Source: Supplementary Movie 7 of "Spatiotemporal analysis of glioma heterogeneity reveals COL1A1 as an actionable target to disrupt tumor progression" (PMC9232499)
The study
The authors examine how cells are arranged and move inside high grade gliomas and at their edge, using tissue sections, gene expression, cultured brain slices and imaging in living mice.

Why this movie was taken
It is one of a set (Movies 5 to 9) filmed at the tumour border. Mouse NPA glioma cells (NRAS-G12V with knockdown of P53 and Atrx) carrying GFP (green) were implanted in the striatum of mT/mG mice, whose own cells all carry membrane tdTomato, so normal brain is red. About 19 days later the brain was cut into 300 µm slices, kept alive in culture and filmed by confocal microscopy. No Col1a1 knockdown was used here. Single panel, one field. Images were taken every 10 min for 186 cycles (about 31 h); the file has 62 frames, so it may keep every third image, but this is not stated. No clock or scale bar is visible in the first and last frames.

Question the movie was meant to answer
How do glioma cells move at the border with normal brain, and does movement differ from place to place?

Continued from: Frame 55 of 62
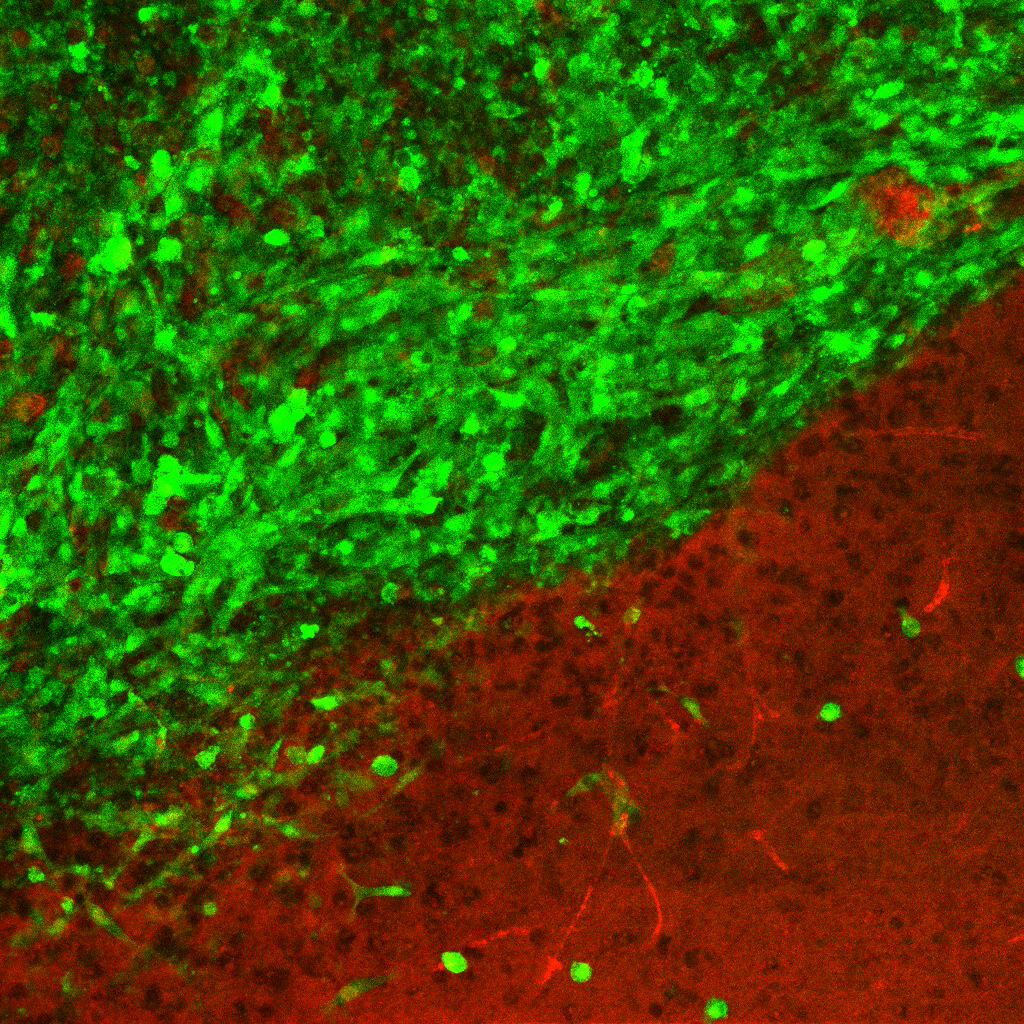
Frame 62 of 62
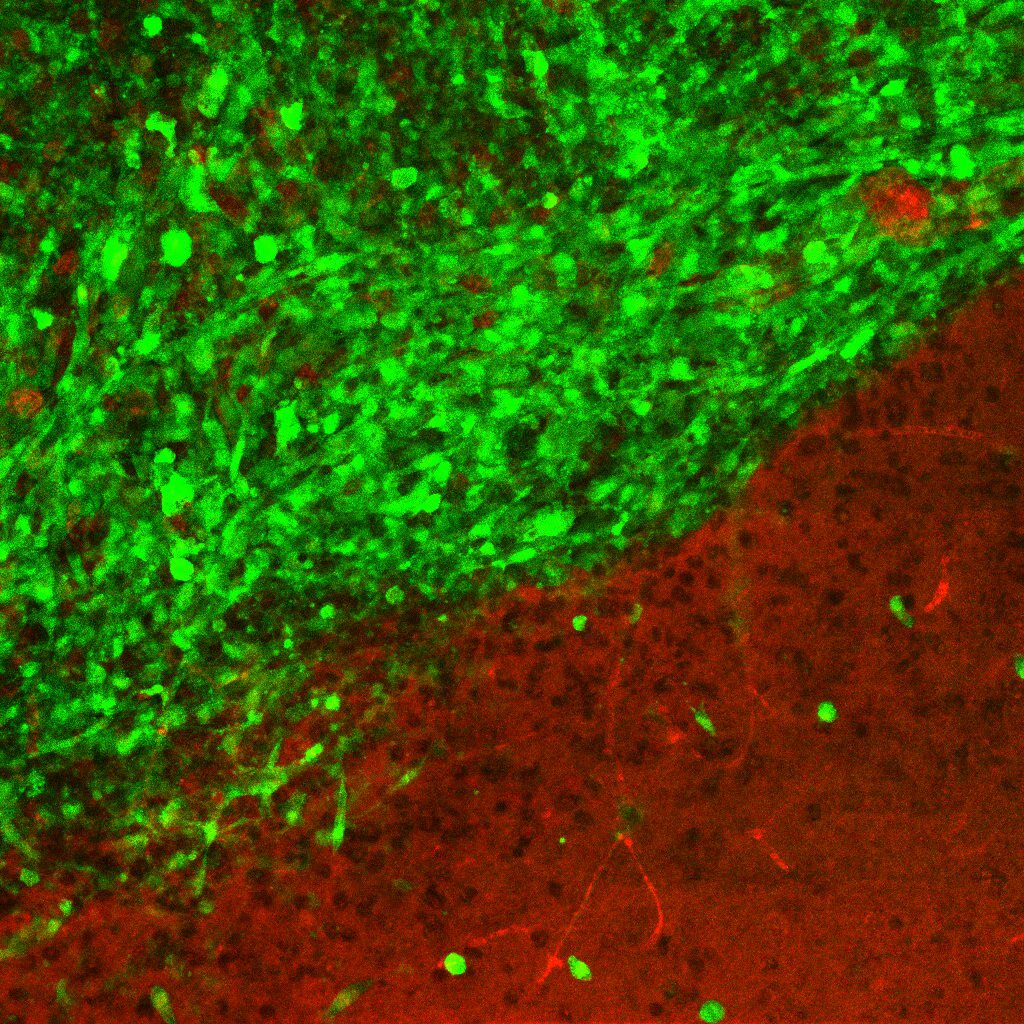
Glioma cells end the recording as they spent it, probing and turning back as often as advancing. The vessel-tracking cell withdraws its sideways process early and realigns along the capillary, bunching up behind the resting cell at the fork before fading by shrinking or leaving focus. From the fork, one of the two pushes a thin process down a single branch, which thins again later, so the branch is probed but no cell body is seen to take it. In the scattered zone, the forked cell becomes the spindle that retreats toward the tumour, while another spindle travels deeper; neighbours there extend branched processes. Most rounded outliers stay put, but one that had rested for most of the recording lengthens and creeps back toward the tumour. The fragmenting cell is reduced to one compact body, which supports death.

The sharp edge holds its line to the end, though a dim cell, partly out of focus, slips out through it and moves into brain roughly in line with the second capillary. Just behind the edge, a spindle in the bundle lengthens and later seems to slip back along the same axis, while another, deeper in, lies across the bundles and hardly moves. Local alignment thus guides some cells without showing shared flow. Overall, movement does differ by place: restrained at the sharp front, dispersive and reversible at the diffuse edge. The cause, perhaps adhesion or matrix, is untested here.

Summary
NPA glioma cells hold a cohesive mass against host brain while releasing single cells that search the neuropil, probably by extending competing protrusions and pulling on surrounding matrix. Frames are 30 min apart: the overlapping neighbouring field of the same slice (Movie 8), filmed every 10 min, matches this movie at every third frame.

At 0 h, the border was sharp along one stretch and diffuse along another, with few cells beyond it. By about 7.5 h (frame 16), several had gathered where a capillary meets the sharp edge. From about 6.5 to 13.5 h (frames 14–28), two slid one after the other along that vessel toward its fork, while others fanned out through neuropil. Around 19.5–23 h (frames 40–47), travelling and resting cells lay side by side, and spindles crossed from the diffuse zone to the next capillary. From 23 to 30.5 h, several outliers near the vessels rounded up, one cell fragmented, and a third cell tracked the capillary to its fork.

The sharp edge barely advanced, shifting by about 1% of the field width or less. Elongated cells behind it lay parallel to the border from the start and became somewhat better aligned, while the deeper tumour kept many rounded cells.

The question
This movie answers the question partly. Movement does differ by place. Along the sharp edge, aligned cells mostly stay confined, with occasional escape near capillaries (frames 16, 47 and 55–62). Along the diffuse edge, single cells leave repeatedly but turn, pause and return (frames 16, 32, 40 and 62). Beyond the border, invasion is individual and intermittent. Three cells followed one capillary (frames 14–22, 22–28 and 47–55), but others crossed or left it (frames 18–40). In living mice, perivascular glioma leader cells also moved outward more often and faster than those in parenchyma [PMC6375955].

Collective organisation shows as aligned bundles. No net one-way flow was found in the tumour. In the overlapping field, bright spots that moved clearly near the sharp edge went in equal numbers each way along the border (24 and 24), mostly parallel to it. That fits two-way streams better than one-way flocks, the distinction drawn in models of such tumours [PMC7244185], but crowding makes individual tracks uncertain. One slice cannot show how general this is or what causes it.

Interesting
Escape through the sharp edge clusters near capillaries (frames 16, 47 and 55–62). Vessels may open weak points by supplying perivascular matrix or attractants such as bradykinin, which draws glioblastoma cells to vessels in other models [PMC7012982]. Confidence is low to moderate, because events are few and chance could suffice. Mapping exits against labelled vessels in many slices, then blocking integrins or the bradykinin receptor, would test this.

Late rounding is local. Near the sharp edge and its capillaries, cells became rounder (median length-to-width ratio about 2.1 early, 1.8 at the end), while those beyond the diffuse edge became longer (about 1.9 to 2.5). That argues against uniform decline of the slice, although stress could still differ by place or depth. Some resting cells moved again and one fragmented, so rounding has more than one meaning. Reporters for cell cycle and caspase activity, with a less illuminated control slice, would separate these.

Movement beyond the border is two-way. Cells came in from deeper brain and travelled toward the tumour (frames 1–7, 13–16 and 20–24), and others turned back. The inward moves are clear; their cause is not. They could be an undirected search or attraction to the mass. Tracking in three dimensions over a wider field would show whether paths have any outward or inward bias.

